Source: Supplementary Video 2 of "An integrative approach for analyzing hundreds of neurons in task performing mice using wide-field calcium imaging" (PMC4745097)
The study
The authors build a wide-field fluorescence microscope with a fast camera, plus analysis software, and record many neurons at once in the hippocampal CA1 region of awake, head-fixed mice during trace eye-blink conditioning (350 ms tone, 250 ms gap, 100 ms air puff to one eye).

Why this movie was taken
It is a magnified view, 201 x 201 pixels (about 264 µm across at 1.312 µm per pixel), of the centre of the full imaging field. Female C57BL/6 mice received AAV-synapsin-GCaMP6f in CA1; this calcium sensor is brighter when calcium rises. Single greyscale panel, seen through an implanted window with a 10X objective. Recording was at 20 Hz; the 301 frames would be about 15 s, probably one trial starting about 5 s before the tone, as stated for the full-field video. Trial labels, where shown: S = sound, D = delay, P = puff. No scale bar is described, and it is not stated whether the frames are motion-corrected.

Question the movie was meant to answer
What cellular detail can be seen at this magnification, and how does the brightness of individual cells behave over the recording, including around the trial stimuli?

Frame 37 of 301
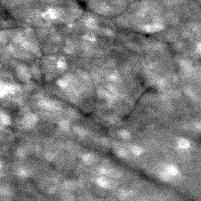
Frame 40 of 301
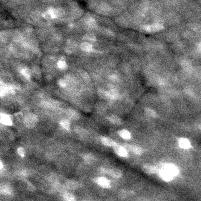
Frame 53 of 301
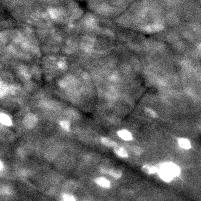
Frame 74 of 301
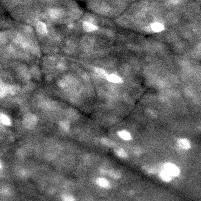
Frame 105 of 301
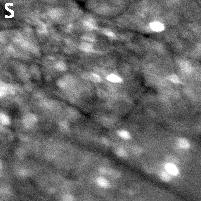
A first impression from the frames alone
Tone- and puff-period cells and surge-linked cells occupy largely different parts of the field. Seen: the cells that appear in frames 101 to 129 lie mainly in the upper and right-hand tissue, and many are small, elongated and roughly parallel. The strongest cells of the first pre-tone event (frames 40 to 53), and many early recruits of the second and third volleys, lie in the lower field: the vessel-side group, the soma above it, the right-hand soma, the lower-left soma and the largest source. There are exceptions: the central soma, some upper-centre cells, a small lower-left cell and a cell above the largest source. Inference: if the focal plane is slightly tilted, the two zones could sample different CA1 depths, for example stratum oriens against pyramidale, or deep against superficial pyramidal cells. The event types would then be separated by layer and not by chance. The notes treated subsets as changing but did not describe this regional split.

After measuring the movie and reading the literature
Tone cells and surge cells favour different patches
In one mouse's hippocampus, cells that light up around a tone and puff mostly lie above cells that light up in spontaneous group surges, in two of two trials, but 10 of 22 tone or puff cells also join a surge and no depth data show that the groups are different tissue layers.

The missing tests come first. There is no depth stack, and only two trials of one field from one mouse, so layer identity and long-term stability cannot be tested here.

The regional split is real in this trial. Of 74 active sources in the crop, only 4 of 23 tone/puff cells lie in the lower part (rows 125 and beyond), against 53-61% of the 33-34 cells in each of three surges (AUC 0.71-0.80, label permutation p below 0.003). It is a tendency: 10 of 22 tone/puff cells also join a strong surge, overlap with the last surge is at chance, and the short frame-234 surge is hardly separated. If neighbours share labels over 30-50 px, chance gives the crop's split in 10-19% of draws.

The description needs changing. Most surge cells lie above the large vessel too. Upper and lower cells have equal size and elongation, and a group of six cells active before the tone lies wholly in the upper zone.

In the full field, 53 tone cells cluster with each other at 12-80 px after duplicates are merged, and 8 join the first surge where 22 are expected. The vertical order holds to the right of the crop but reverses at the left. In Video 3, another trial, tone/puff cells lie above all four spontaneous events (AUC 0.71-0.88). With position removed, surge strength correlates across trials (rho 0.46), tone strength weakly (0.25), and surge against tone negatively (-0.29; the reverse pair -0.21 is not significant). I read this as local functional patches; their cause is untested.

The layer inference is not supported. The split runs nearly at right angles to the cells' long axis (99 against 25 degrees), along which there is little separation. But Fig. 1B shows the layer cut obliquely, so a sublayer contribution is possible.

The source paper reports small clusters of similarly modulated cells and no pattern over the whole field. Its 40-trial map shows red and blue cells largely mixed in this area, with a non-significant bias in the same direction by rough reading. Figs. 3C and 4A show many cells reduced for about 4 s after the tone, an interval without surges in both trials. I infer, without a cell-by-cell test, that tone-suppressed cells include the surge-prone ones. Spatial clusters of spontaneously correlated cells in this task are known (PMC3964823); PMC8064758 found no clustering of conditioning cells. What remains new is only the surge-against-tone pairing, in two trials.

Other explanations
1. Layer or sublayer split in a tilted or curved section, about 20%. The needed test (depth stack or layer marker) cannot be run. For: Fig. 1B shows the window plane cutting the curved pyramidal layer obliquely in this animal, so depth must vary over the full field; deep and superficial CA1 cells differ in cue coding and ripple recruitment (PMC10611787; PMC5321734 abstract). Against: cell long axes average 25 degrees but the split normal is 99 degrees; along the cell axis AUC is 0.60-0.64, intervals including 0.5, across it 0.72-0.78; in Video 3, 0.45-0.62 against 0.72-0.84. That elongation follows the apical-basal axis is inferred. Size and shape are equal and the order reverses at the left (a curved band could also do this).
2. Chance draw of correlated patches with no stable bias, about 10%. For: nulls in a check. Against: same direction in trial 2, position-removed correlations.
3. Motion, focus or display artefact, about 5%. Against: checks. Light spread and local-contrast processing may still distort amplitudes.

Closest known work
Nearest: PMC4745097 (source, opened) already reports small clusters of tone-excited and tone-suppressed cells. Left as new: that surge-recruited cells form the opposing patches in two trials.
PMC3964823 (opened at passages): two-photon CA1, same kind of task; spontaneously correlated cells cluster (72 against 107 um), time-tuned cells do not. Same: spatial groups of co-active cells. Differs: no tone-against-surge comparison; task-tuned cells unclustered.
PMC8064758 (opened at passages): similar wide-field imaging; conditioning and extinction cells not clustered, which goes against tone clustering.
PMC9640218 (opened at passages): ripple types recruit distinct assemblies with unbiased anatomical distribution, against spatial surge groups if surges are ripples.
PMC10611787 (opened at passages): air-puff cells join ripples more, no significant layer bias, against the opposition if surges are ripples.
PMC5321734 (abstract only): deep CA1 cells more tied to landmarks.

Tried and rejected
Vessel as border. Size or shape difference. Upper zone as stimulus-specific: pre-tone group. One vertical order over the whole field: reverses at left. One fixed border: in the area seen by both movies the classes interleave, e.g. Video 2 surge-only cells from row 501 and tone-only cells to row 571. Duplicate detections as cause of clustering: survives merging and rings of 12-80 px. Position alone as cause of cross-trial correlation: mostly survives, tone-then-surge falls to p=0.065. Motion or saturation.

